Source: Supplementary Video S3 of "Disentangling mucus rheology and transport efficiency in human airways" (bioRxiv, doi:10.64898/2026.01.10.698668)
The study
The authors grow bronchial epithelium from primary cells of healthy human donors at an air-liquid interface. The cultures have mucus-producing goblet cells and ciliated cells. They choose cultures that form mucus vortices, measure mucus transport and mucus mechanical properties in place, and ask how the two relate.

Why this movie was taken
It compares two preparations of the mucus layer, side by side. Left panel: native mucus. Right panel: over-hydrated mucus, made by repeatedly adding PBS to the apical (air-facing) surface. Each vortex in the study came from a different culture. Imaging is bright-field, with no fluorescent marker; for transport measurements the authors used a 20x objective at 37°C in humid air and tracked cell debris trapped in the mucus. No structures are labelled in the frames. A clock in the top left runs from 0 s to 15 s over 77 frames, so about 0.2 s per frame if evenly spaced. The scale bar in each panel appears to read 100 µm.

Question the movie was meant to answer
How do the appearance and motion of the mucus compare between the two conditions?

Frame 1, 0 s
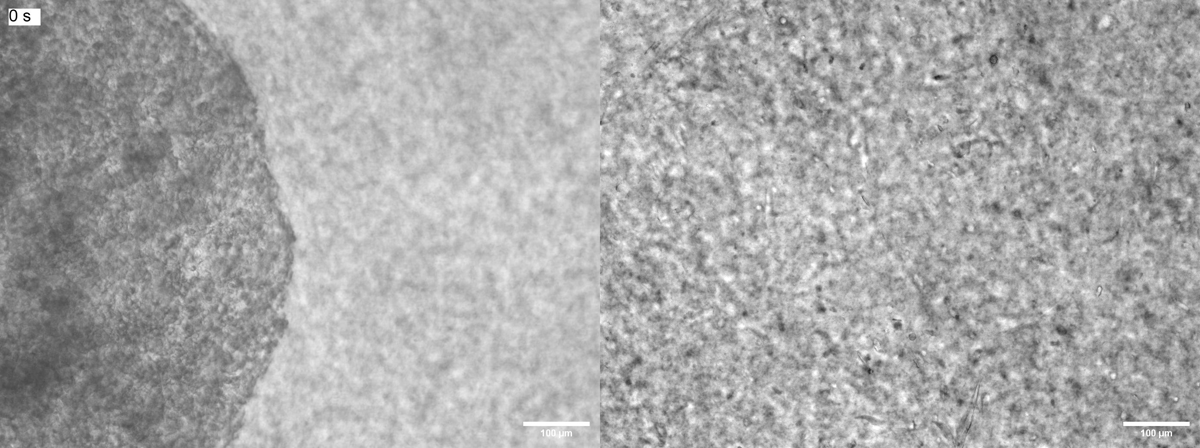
Human bronchial epithelium at an air-liquid interface rebuilds the airway's clearance machinery. Goblet cells secrete gel-forming mucins, mainly MUC5AC and MUC5B in airways generally, which swell into a hydrated, crosslinked network. Ciliated cells beat in the thin periciliary liquid beneath, and their tips push the gel along. In other cultures of this kind, mucus circles where the cilia beneath beat in a circular pattern, in swirls of either handedness that do not depend on the shape of the dish [PMC5799192]; the vortices chosen here are probably the same. Hydration sets mucin concentration and so the gel's stiffness and cohesion; the experiment asks whether adding PBS changes how the mucus holds together and moves.

At the start, the native mucus appears gathered into a compact mass, probably a rotating plug: it is dense, packed with trapped cells and debris, and ends at a sharp, smoothly curved edge several hundred micrometres long. Beyond that edge the culture is pale and blurred, so the surface there carries little debris-laden mucus, or lies out of focus. The over-hydrated culture shows no such border. Its debris is scattered singly or in small clumps across the field, as expected if PBS has diluted and spread the gel, although underlying cells probably add to this texture. Each condition is a different culture, and one frame cannot yet show transport.

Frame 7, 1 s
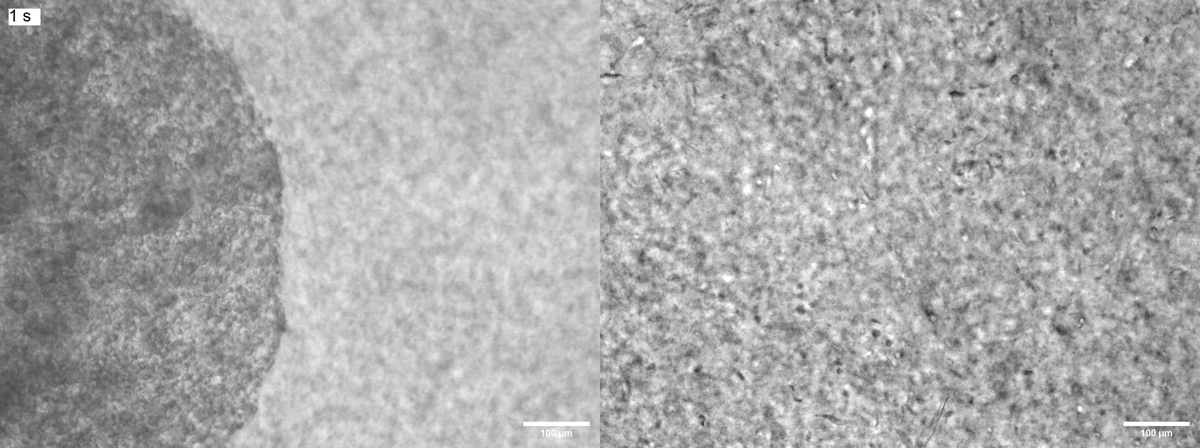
The native mucus rotates as a single cohesive body, which supports the earlier guess of a plug. A notch on its rim travels about 130 µm clockwise, while a dense patch deeper inside covers roughly 90 µm in the same direction. Speed rises with radius and the internal texture is preserved: the whole visible plug turns about 15° in 1.2 s around a centre roughly 90 µm outside the field. The mucin network may transmit the push of many cilia across the mass, but ciliary force that grows with radius would give the same constant turning rate, as found in similar cultures [PMC5799192]. Beyond the rim the blurred pattern stays put, so it is probably stationary epithelium below focus. A faint fragment some 50 µm outside the rim nevertheless drifts the same way at about 50 µm/s, less than half the speed solid rotation would give it there. Thin liquid beyond the plug therefore probably moves and is sheared.

The over-hydrated culture also keeps a clockwise vortex, centred within the field: debris above the centre drifts one way and debris below drifts back, by roughly 35–50 µm, over largely fixed cell texture. This is about 10°, or two-thirds of the native turn. Ciliary driving therefore persists after PBS, and dilution or a different culture could explain the lower rate.

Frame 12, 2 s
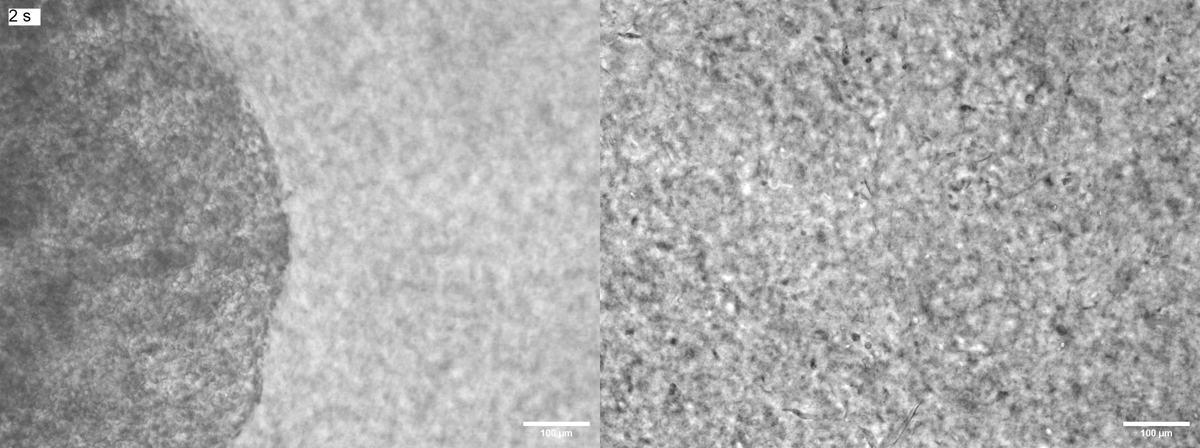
Both mucus layers keep circulating steadily, as expected if cilia supply continuous drive. In the native plug, the rim notch travels another 100–115 µm clockwise while the deeper dense patch moves about 75–80 µm, and both keep their form. That is roughly 12° in one second, the same rate as before. The rim's irregularities travel with it, so the edge belongs to the gel itself, with no visible tearing or shedding. The faint fragment outside the rim keeps lagging behind it, so it belongs to a slower liquid film and not to the gel.

The over-hydrated layer also turns clockwise, with speed growing outward. Debris above and to one side of the centre moves about 30 µm, a thin strand below it about 40 µm, and a piece near the far edge about 60 µm. Those distances give about 8°, two-thirds of the native rate. Dilution has therefore not abolished coordinated transport. Either residual mucin still links the layer, or aligned cilia impose this pattern on thinner fluid. The distances between neighbouring debris change several times more than in the native plug, which hints that the links are looser.

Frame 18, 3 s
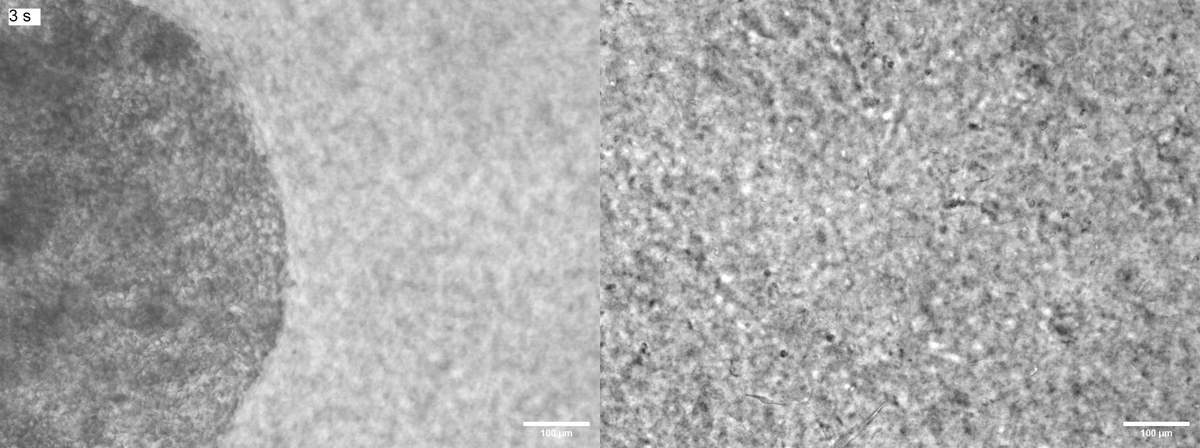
The native plug keeps rotating clockwise as a near-rigid gel. The dense inner patch covers about 85 µm in small, even steps, and a rim irregularity about one and a half times as far out covers roughly 130–140 µm. Both correspond to about 15° in 1.2 s. Equal turning at two radii means little shear within the plug, as expected if crosslinked mucins spread the push of many cilia. The rim's outline shifts as the plug turns, with its lower part drawing inward, so the plug is probably not quite circular rather than shrinking.

The over-hydrated vortex also persists, turning about 10°, again two-thirds of the native rate. An oblique strand well away from the centre moves about 60 µm and keeps its form. The layer is not a rigid sheet, however: a dark clump far from the centre starts to drift inward, by about 7 µm, while a branched strand near the centre moves relative to its neighbours. The difference between the two cultures is thus cohesion as well as speed, although motion alone does not measure stiffness.

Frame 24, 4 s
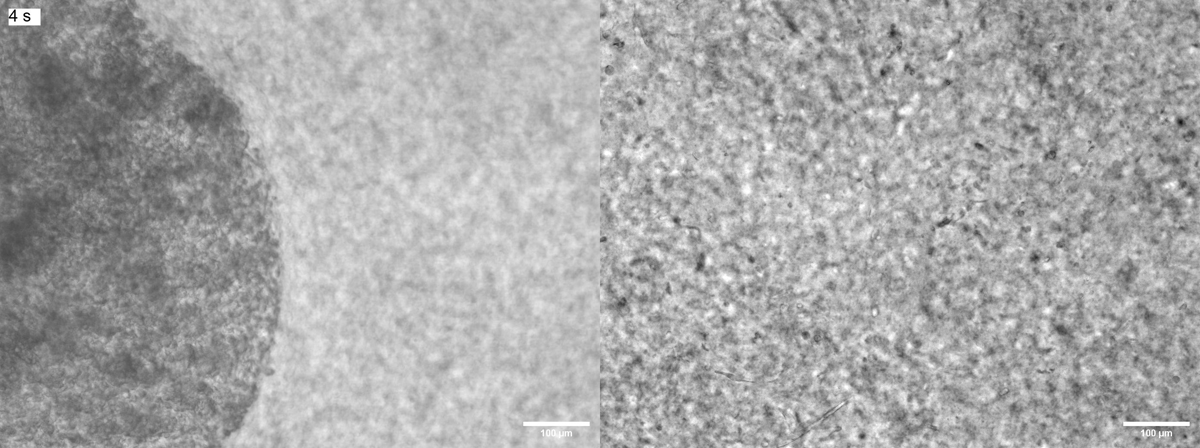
Neither layer changes its mode of transport: the native plug turns about another 15° clockwise, and the over-hydrated layer about 10°. In the native mucus, a small projection on the rim is carried about 140 µm and stays attached, a dense patch behind the rim covers about 105–115 µm, and the part nearest the centre moves only about 40 µm. A rougher, flatter stretch of rim comes into view as the plug turns, supporting an irregular outline rather than shrinkage. Such sliding as one body needs a low-friction layer beneath, probably the periciliary liquid, which tethered mucins keep free of gel in airways generally.

In the over-hydrated culture, two thin strands well away from the centre move about 60–70 µm and stay recognisable. A strand can keep its own shape in a flowing liquid, so this does not test the layer. Distances between debris do: a dark clump moves about 13 µm closer to the centre in this interval, and neighbours typically shift by about 2% of their separation, against under 0.5% in the native gel. The diluted layer is therefore slowly rearranging as it turns.

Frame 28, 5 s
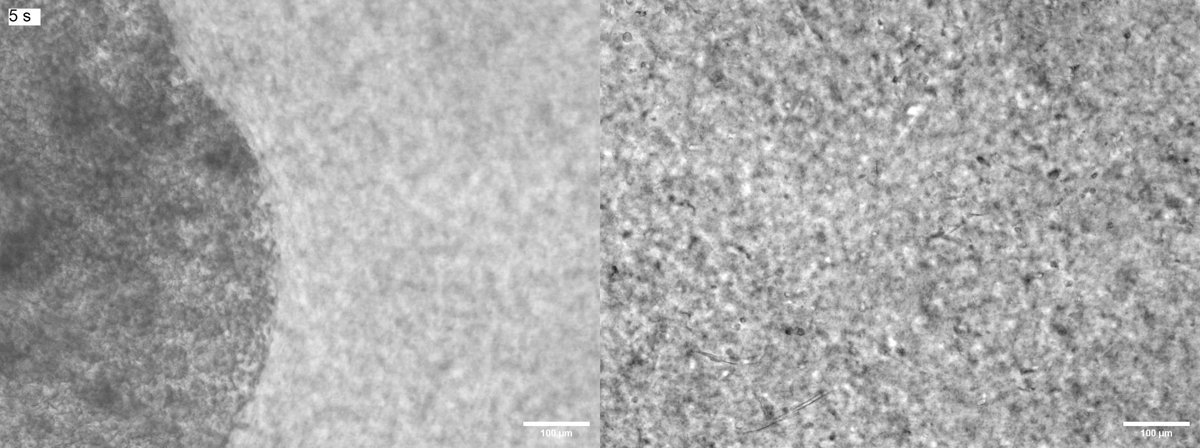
The native plug keeps rotating clockwise under continuous ciliary drive, with no sign of slowing. A dense patch near its rim covers about 75 µm, one midway in about 45 µm and the innermost about 25 µm, giving roughly 10° in 0.8 s around a centre beyond the edge of the field. This is the established rate of about 12° per second. The patches keep their shapes while the rough, straighter stretch of rim swings further into view, so the gel's margin is irregular but does not visibly flow or fray.

The over-hydrated layer turns about 6–7°: debris above and to one side of the centre moves about 20–30 µm, and the two strands below move about 35 and 55 µm. This vortex still runs at two-thirds of the native rate. Its contents also rearrange: a dark clump moves about 14 µm inward while the branched strand near the centre moves slightly outward, so their separation shortens. A liquid can flow in this way and a solid gel cannot. With separate cultures, ciliary number or alignment could explain the slower turning as readily as hydration.

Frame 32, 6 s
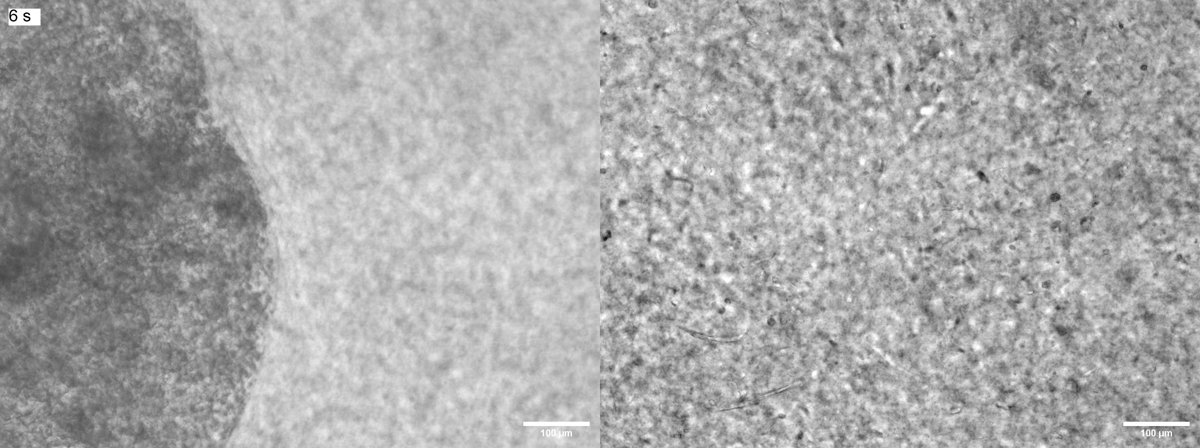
Both vortices keep turning clockwise at a steady pace, so neither the ciliary drive nor the mucus resistance has visibly changed. In the native plug, a dense patch near the rim advances about 75 µm in fairly even steps, a midway patch about 50 µm and the innermost about 20 µm, or roughly 10°. The ragged rim projection, carried about 70 µm, stays attached and keeps its place relative to these patches. The gel therefore shows no detectable yielding, even at its margin.

In the over-hydrated layer, debris moves about 35–40 µm one way on one flank and about 30–35 µm the opposite way on the other, while the lower strands move about 40–45 µm, or about 7°. One larger step at the start, seen in this panel alone, is probably uneven frame timing; without it the rate is still two-thirds of the native one. The dark clump moves about 23 µm inward and closes on the branched strand by about 15 µm, so the diluted layer deforms while it turns. Weaker coupling of cilia to diluted mucus could explain the slower turning, but so could differences in ciliary beating or alignment between cultures.

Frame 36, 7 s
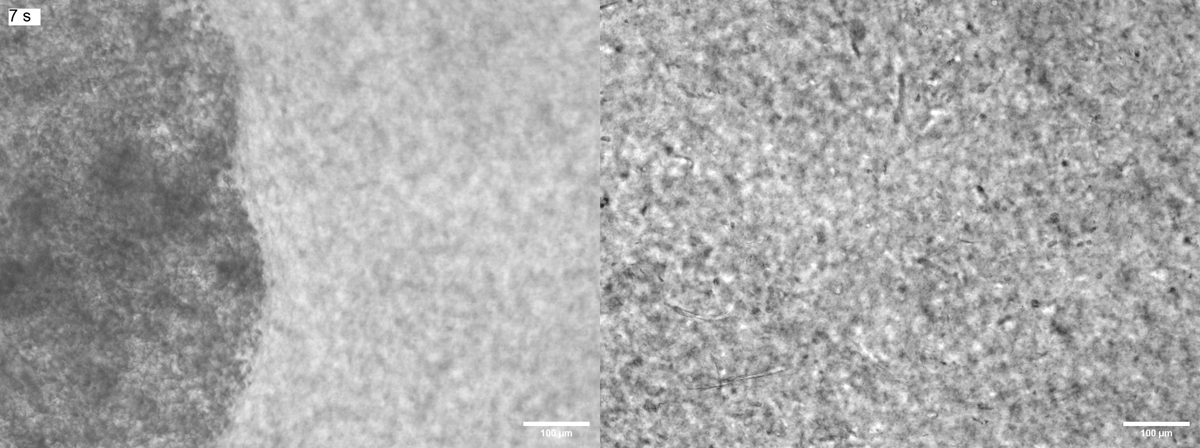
Both layers keep turning clockwise under steady ciliary drive, but the over-hydrated layer does not turn as one rigid sheet. An oblique strand below its centre travels about 35–40 µm and tilts by roughly 7°, and debris on opposite flanks moves about 35 µm in opposite directions, also giving about 7°. The average rotation is therefore coherent. Nearer the centre, however, the dark clump slips about 25 µm inward and comes about 16 µm closer to the branched strand, while that strand moves outward. The diluted mucus thus flows internally, as a weak or uncrosslinked liquid would. Debris at different heights in the layer could add to this.

The native plug carries its rim projection and the dense patch behind it about 90–95 µm, and a midway patch about 60 µm, or 12–13°, with no visible yielding at the margin. Most of the excess over its usual 10° comes in one double-sized step about the same centre. All the cilia are unlikely to double their push for a fifth of a second, so a lost frame is the likelier cause. The over-hydrated vortex then still turns at about two-thirds of the native rate.

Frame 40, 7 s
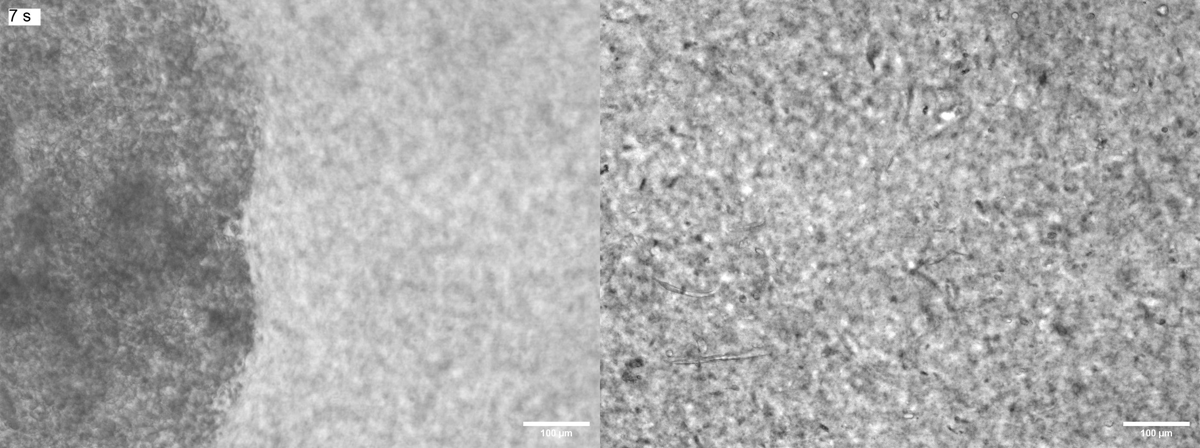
Both layers continue steady clockwise transport, so ciliary driving and mucus drag still appear balanced. With inertia negligible at this scale, the mucus should slow almost at once if the cilia faltered, so the fairly even steps point to uninterrupted beating. In the native plug, the rim projection and the dense patch behind it each advance about 75 µm, while the midway patch covers about 50 µm, or roughly 10°. The projection stays attached, and a longer stretch of rim follows it round, so the margin still behaves as part of one cohesive gel.

The over-hydrated layer turns about 6–7°, two-thirds of the native rate, with the oblique strand moving about 45 µm and debris on the opposite side about 40 µm the other way. The dark clump meanwhile moves another 23 µm toward the centre and the branched strand drifts outward, so debris that starts on different orbits is brought together. The slower turning therefore goes with internal flow, but hydration remains inseparable from culture-to-culture differences in ciliary activity.

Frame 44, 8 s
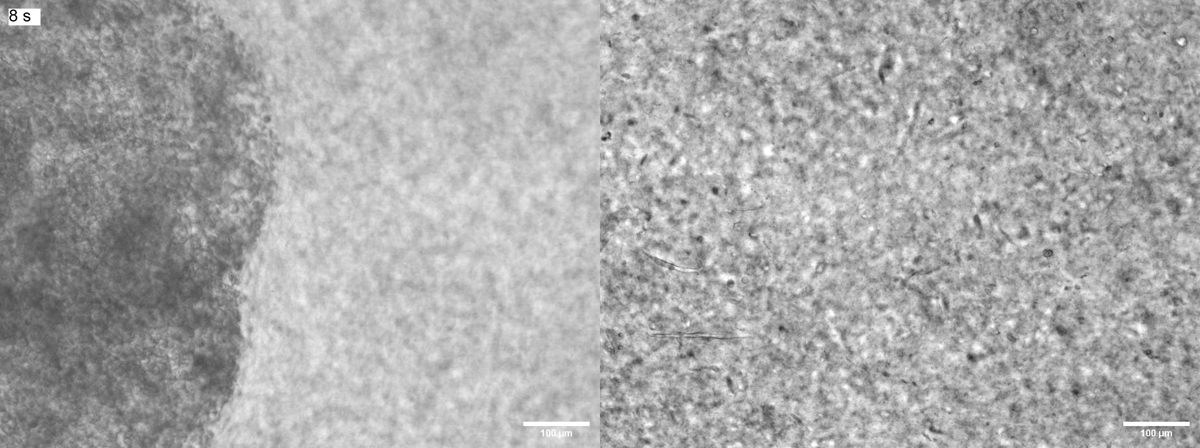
Both mucus layers still turn clockwise under steady ciliary drive. The native plug carries its rim projection about 80 µm and the dense patch behind it about 70 µm, while the midway patch moves about 45 µm, again roughly 10° in fairly even steps. The rim bulges farther out upstream of the projection and draws in downstream, as expected of an irregular outline turning past, not of a gel swelling. A small dark fragment appears about 50 µm outside the rim and follows the plug at about 45 µm/s, little more than a third of the speed it would have if fixed to the gel. The gel's edge therefore borders a liquid film that moves more slowly, whether the plug drags it or cilia push it.

In the over-hydrated layer, the two strands below the centre each move about 45 µm together, and the straighter one tilts by about 6–7°, matching its orbit. The dark clump nearer the centre moves another 23 µm inward, and the branched strand about 11 µm outward, so the layer keeps rearranging despite this regular outer motion. The vortex stays near two-thirds of the native rate, with hydration and culture differences still unseparated.

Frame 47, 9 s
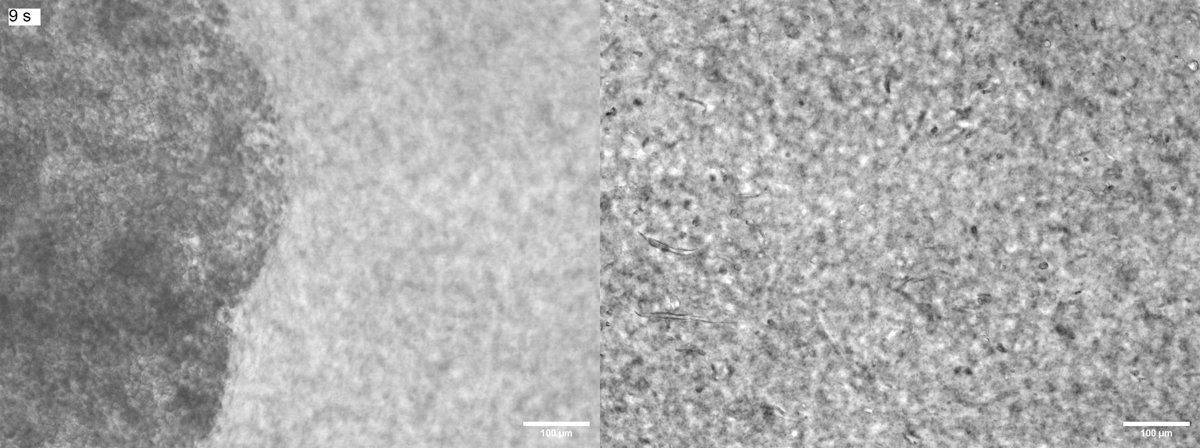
Both vortices keep turning clockwise at an unchanged rate: the distances are shorter because this interval is 0.6 s. In the native plug, the rim projection and the dense patch behind it each move about 55–60 µm, and a pale patch farther in moves about 45 µm. That is roughly 7° in fairly even steps, or about 12° per second. The notch beside the projection deepens little if at all, although a thin, irregular margin is where a weak gel should yield first. Its persistence suggests that the mucin network stays elastic or relaxes slowly at this low stress. The fragment outside the rim covers only about 20 µm, so the surrounding film is still left behind.

In the over-hydrated layer, the two strands rise about 25–30 µm while debris on the opposite flank descends about 20 µm, or roughly 5°, two-thirds of the native rate. The strands vary in sharpness as they travel, probably bobbing through focus. The dark clump moves about 17 µm closer to the centre, so deformation here is a change in the spacing of the debris more than in the strands. Slower turning and internal flow are now stable features of this vortex, but one culture per condition cannot attribute either to hydration.

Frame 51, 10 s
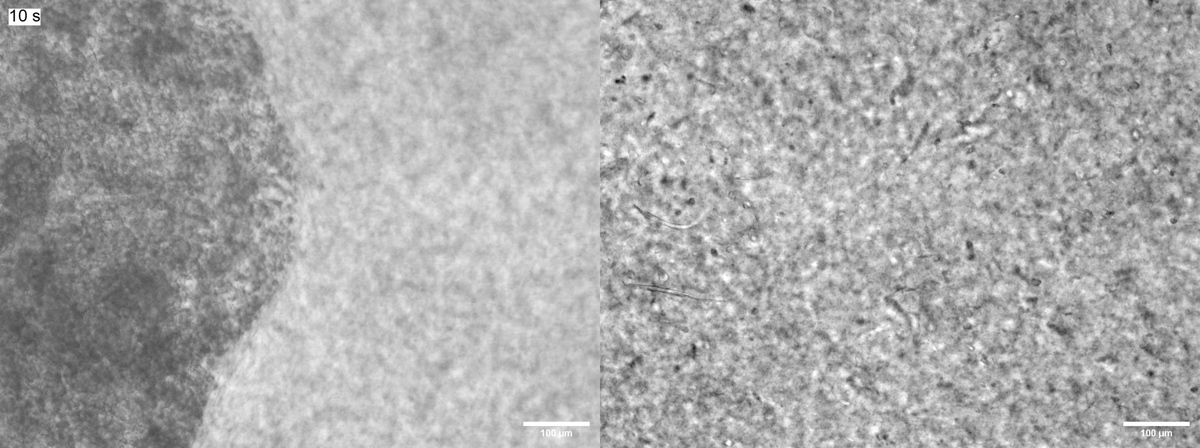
Both vortices turn clockwise without pause, so ciliary drive and mucus drag remain balanced. In the native plug, the rim projection moves about 75 µm and the pale patch behind it about 60 µm in fairly even steps, or roughly 10° in 0.8 s. A rounded body on the projection, perhaps a trapped cell, blurs as it travels, and the corner beside it looks softer. Nothing detaches beside it, so this is more likely a change in tilt or focus than shedding, though slight local relaxation of the gel cannot be excluded. Farther upstream, the loose fragment outside the rim trails at about 40 µm/s, a third of the speed of solid rotation there.

In the over-hydrated layer, the two strands rise together by about 40 µm while debris on the opposite flank descends about 25–30 µm, giving roughly 6–7°. The other strand looks more hooked, which could mean bending or simply more of its length entering focus. Clearer evidence of deformation lies nearer the centre: the dark clump moves about 21 µm inward and the branched strand about 12 µm outward, on opposite sides of the vortex. The diluted mucus is therefore flowing as it turns.

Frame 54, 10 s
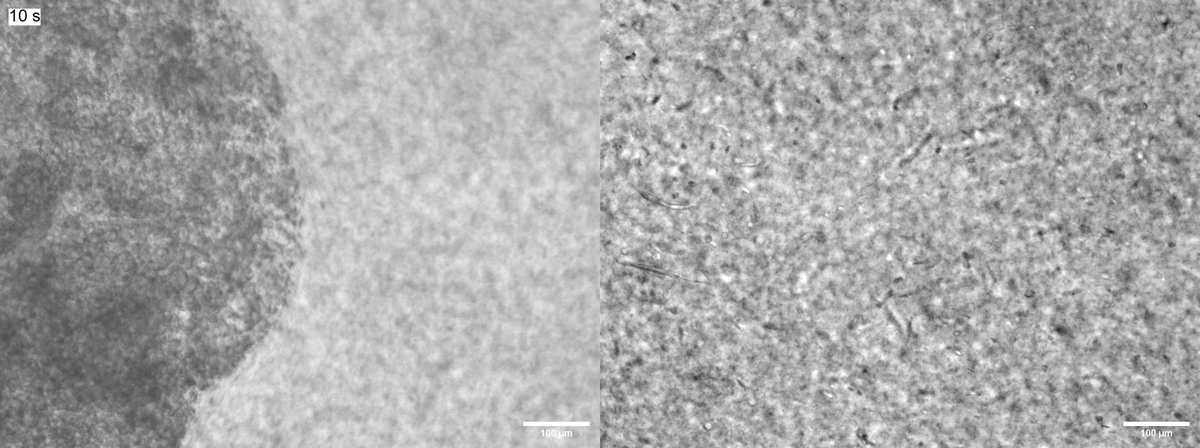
Both vortices keep turning clockwise at their established rates, and this interval helps settle whether the native margin is loosening. In the native plug, the projection on the rim travels about 55 µm and a pale patch behind it nearly 50 µm in even steps, or roughly 7° in 0.6 s. The rounded body on the projection shows a crisp outline again and is still attached. Its earlier blurring was therefore probably a change of focus or tilt rather than loosening of the gel, and mucin cohesion appears to hold even at this exposed margin.

In the over-hydrated layer, the two strands rise about 25–30 µm, or roughly 5°, and the straighter one tilts by about 4°, broadly matching its orbit. The other strand now looks fainter and less hooked, which favours focus over progressive bending. Individual strands thus look stiff, yet the debris around the centre keeps changing its spacing, with the dark clump another 12 µm farther in. This vortex still turns at two-thirds of the native rate, so the diluted mucus is transported in a coordinated way without being held together as a solid.

